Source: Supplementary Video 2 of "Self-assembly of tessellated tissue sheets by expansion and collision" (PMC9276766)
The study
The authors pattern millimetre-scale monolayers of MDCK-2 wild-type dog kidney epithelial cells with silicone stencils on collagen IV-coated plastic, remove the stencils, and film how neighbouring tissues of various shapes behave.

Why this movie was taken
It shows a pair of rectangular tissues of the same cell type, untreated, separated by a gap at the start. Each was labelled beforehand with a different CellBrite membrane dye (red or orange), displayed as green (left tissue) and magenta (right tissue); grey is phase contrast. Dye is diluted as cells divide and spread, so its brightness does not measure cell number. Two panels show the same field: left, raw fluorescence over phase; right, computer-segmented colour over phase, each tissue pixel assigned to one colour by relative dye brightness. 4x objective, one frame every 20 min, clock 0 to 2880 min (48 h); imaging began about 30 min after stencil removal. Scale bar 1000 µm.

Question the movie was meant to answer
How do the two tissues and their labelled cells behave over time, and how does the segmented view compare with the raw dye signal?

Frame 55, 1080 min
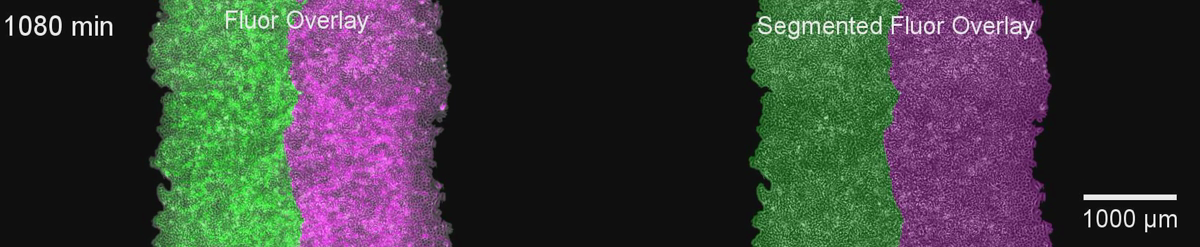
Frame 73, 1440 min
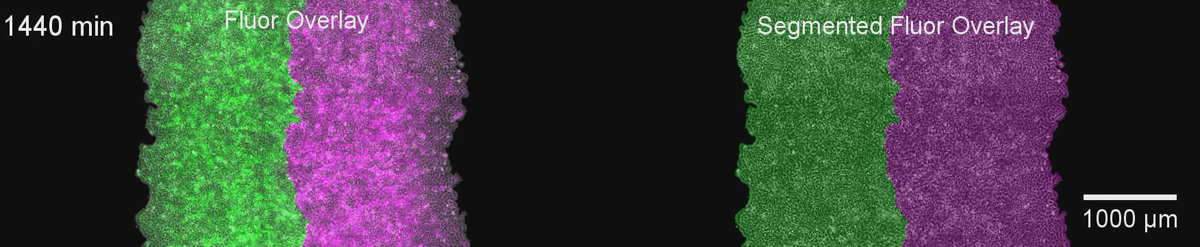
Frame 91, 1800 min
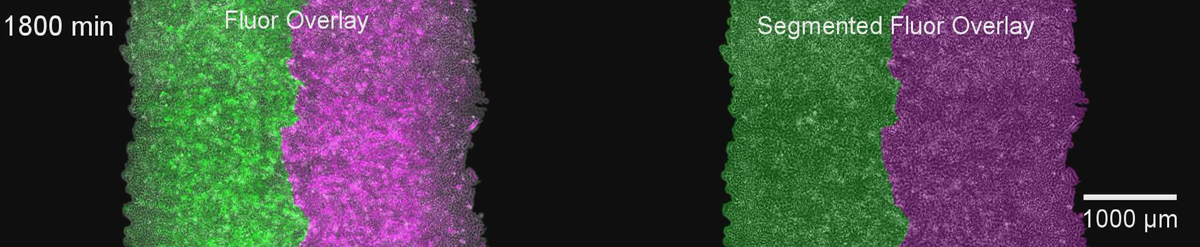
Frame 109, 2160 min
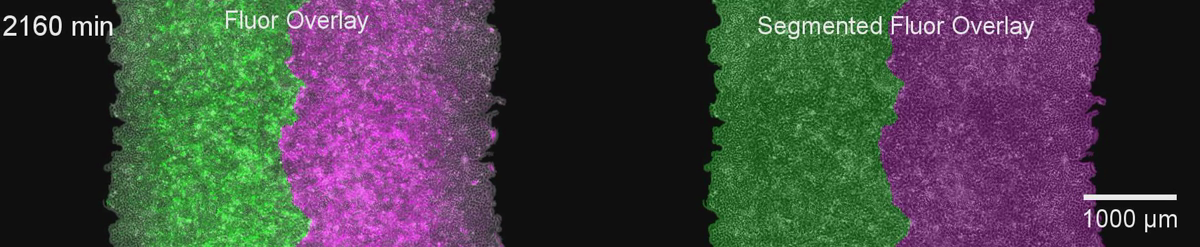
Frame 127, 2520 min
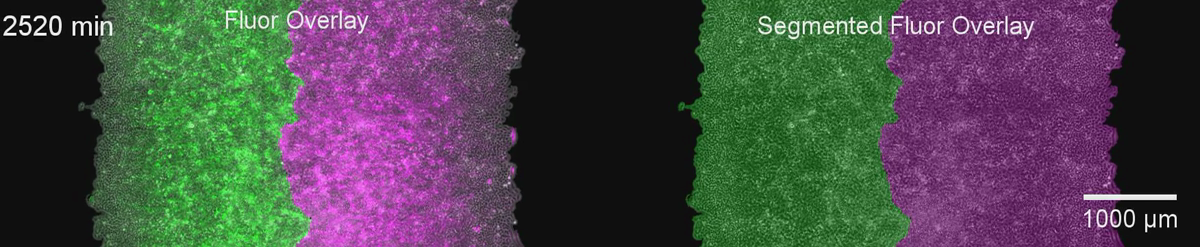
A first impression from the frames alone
Dye retention is shared by a small class of cells, not one exceptional leader. Seen: at least three isolated, strongly dyed objects remain clear in the otherwise dye-poor margin: the known front cell, a second border cell (about 980 to at least 2540 min) and one behind the border (about 1060-2880 min). Neighbours fade around all three. The third keeps its dye without being at the edge, so high dye and leading are separable. Inference: a minority of cells may be arrested, senescent or polyploid, or began with unusual dye loads; some end up at the border because non-dividing cells are not displaced by daughters, rather than because they lead.

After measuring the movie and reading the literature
Three dye-bright cells persist near a spreading edge
As a spreading kidney-cell sheet dilutes its dye at the margin, three objects that look like cells in one tissue stay bright for about a day or more, two on the border and one that falls behind it, so staying bright does not by itself mean being at the front.

No test of cell division, DNA content or senescence is possible in these files, and the one positional test I could run, border enrichment, found none (2 of 4 bright objects at the border, P = 0.15). The claim I keep is therefore narrow.

As these MDCK sheets spread, margins lose dye because edge cells divide and spread, as the authors say. Against that fading margin, 3 of 3 listed objects in the right tissue stay bright. The front cell goes from 4-fold to 12-fold brighter than margin tissue at the same depth. A second border cell starts dim, ends 13-fold brighter and lasts to the last frame. The third, behind the border, stays two- to three-fold brighter while falling from about 140 to 360 um behind the edge. In that one case bright dye is separable from being in front.

Video 3 shows raw dye at about three times the resolution. Both interior cells that I measured stay bright for up to 50 h while surroundings fade five-fold or more. A third was ambiguous and not measured. A bright border cell was followed by eye. Large size is mixed: one cell is 1.4 to 2.5 times its neighbours' area throughout; the other is no larger at frames 40-80. Video 11 looks similar by eye only.

Several results go against a single arrested class. The display is apparently rescaled in time, since summed dye rises 2.5-fold, so only contrast with neighbours is safe. After allowing for that, the front cell's dye is about constant, but the second cell rises too much and the third falls. The left tissue had as many bright margin objects as the right at frame 73 (7 and 7, one at the border each), but none at the border at frames 91-145. Unequal starting load remains a serious rival because no cell could be traced to the start. Growing contrast speaks against load alone, not against a contribution from it.

The idea that daughters fail to displace such cells from the border is not supported: the third object falls behind, and neither border object is consistently ahead of the local edge.

The source paper gives the dilution rule but no exceptions in the passages, Figs 1 and 5, and supplements examined; Figs 2, 3, 4 and 6 were not opened. Lipophilic-dye retention already marks slow-cycling cells, and cell-cycle-delayed leaders are known. Rare division is my best explanation, at about 50%, and is inferred, not seen.

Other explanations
1. Unequal starting dye load, larger cells taking more dye (about 30% as main cause). For: dyed in suspension and 30 min in the stencil; patchy at frame 1; Video 3 cell a already bright at frame 30. Against: contrast of object 1 and cells a, b GROWS, whereas load with equal division keeps it constant. Not excluded, since no cell was traced to the start. 
2. Dye aggregates, debris or dead cells (about 8%). For: white phase-bright specks lie nearby, and object 3 is compact and sometimes touches one (frame 137). Against: objects 1 and 2 elongate, flatten and move with the edge. 
3. Clusters of daughters (about 6%). For: main movie cannot resolve cell borders; object 2 changes shape. Against: no internal boundaries seen in Video 3 cells a and b. 
4. Autofluorescence, or uptake of dyed debris (about 6%): would explain object 2's rise, which retention does not. Not excluded. 
5. Display rescaling: real and distorts absolute trends, but acts on whole frames so cannot pick out single cells. 
6. Leader programme with cell-cycle delay, as published: possible for objects 1 and 2, not for object 3 or Video 3 interior cells; neither border object leads consistently.

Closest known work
Nearest opened: PMC6267670 (opened in part): the lipophilic dye DiD marks slow-cycling cells in MCF-7 and MDA-MB-231. Same: membrane-dye retention in a minority. Differs: cancer lines, no sheet edge or position. 
PMC9091983 (opened in full): commentary on Kozyrska et al., Science 2022 (not opened): p53/p21 and CDK inhibition specify leaders. Same: cell-cycle-delayed cells at an epithelial front. Differs: no dye; here one bright cell is behind the border. 
PMC7498264 (opened in part): same laboratory, FUCCI in expanding MDCK; boundary zone has more cells in G2 than in G1. Passages read do not mention exceptional cells. 
PMC6110746 and PMC13597085: abstracts only. 
Left as new: only that, in wild-type MDCK sheets, a few cells keep membrane dye both on and behind a free edge.

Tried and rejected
First tracker failed; replaced by hand-anchored tracking. Border enrichment: not significant (P = 0.15, n = 4). Consistent leading: no. Green tissue as a same-movie repeat: failed at frames 91-145 (0 at border); 1 of 7 at frame 73. Video 3 cell c: tracked, but a brighter neighbour made it ambiguous, so not measured. Size of Video 3 cell b: not larger at frames 40-80. Absolute retention: blocked by display rescaling. Tracing to frame 1: not possible. Comparison of border occupancy with randomly marked cells: not possible.

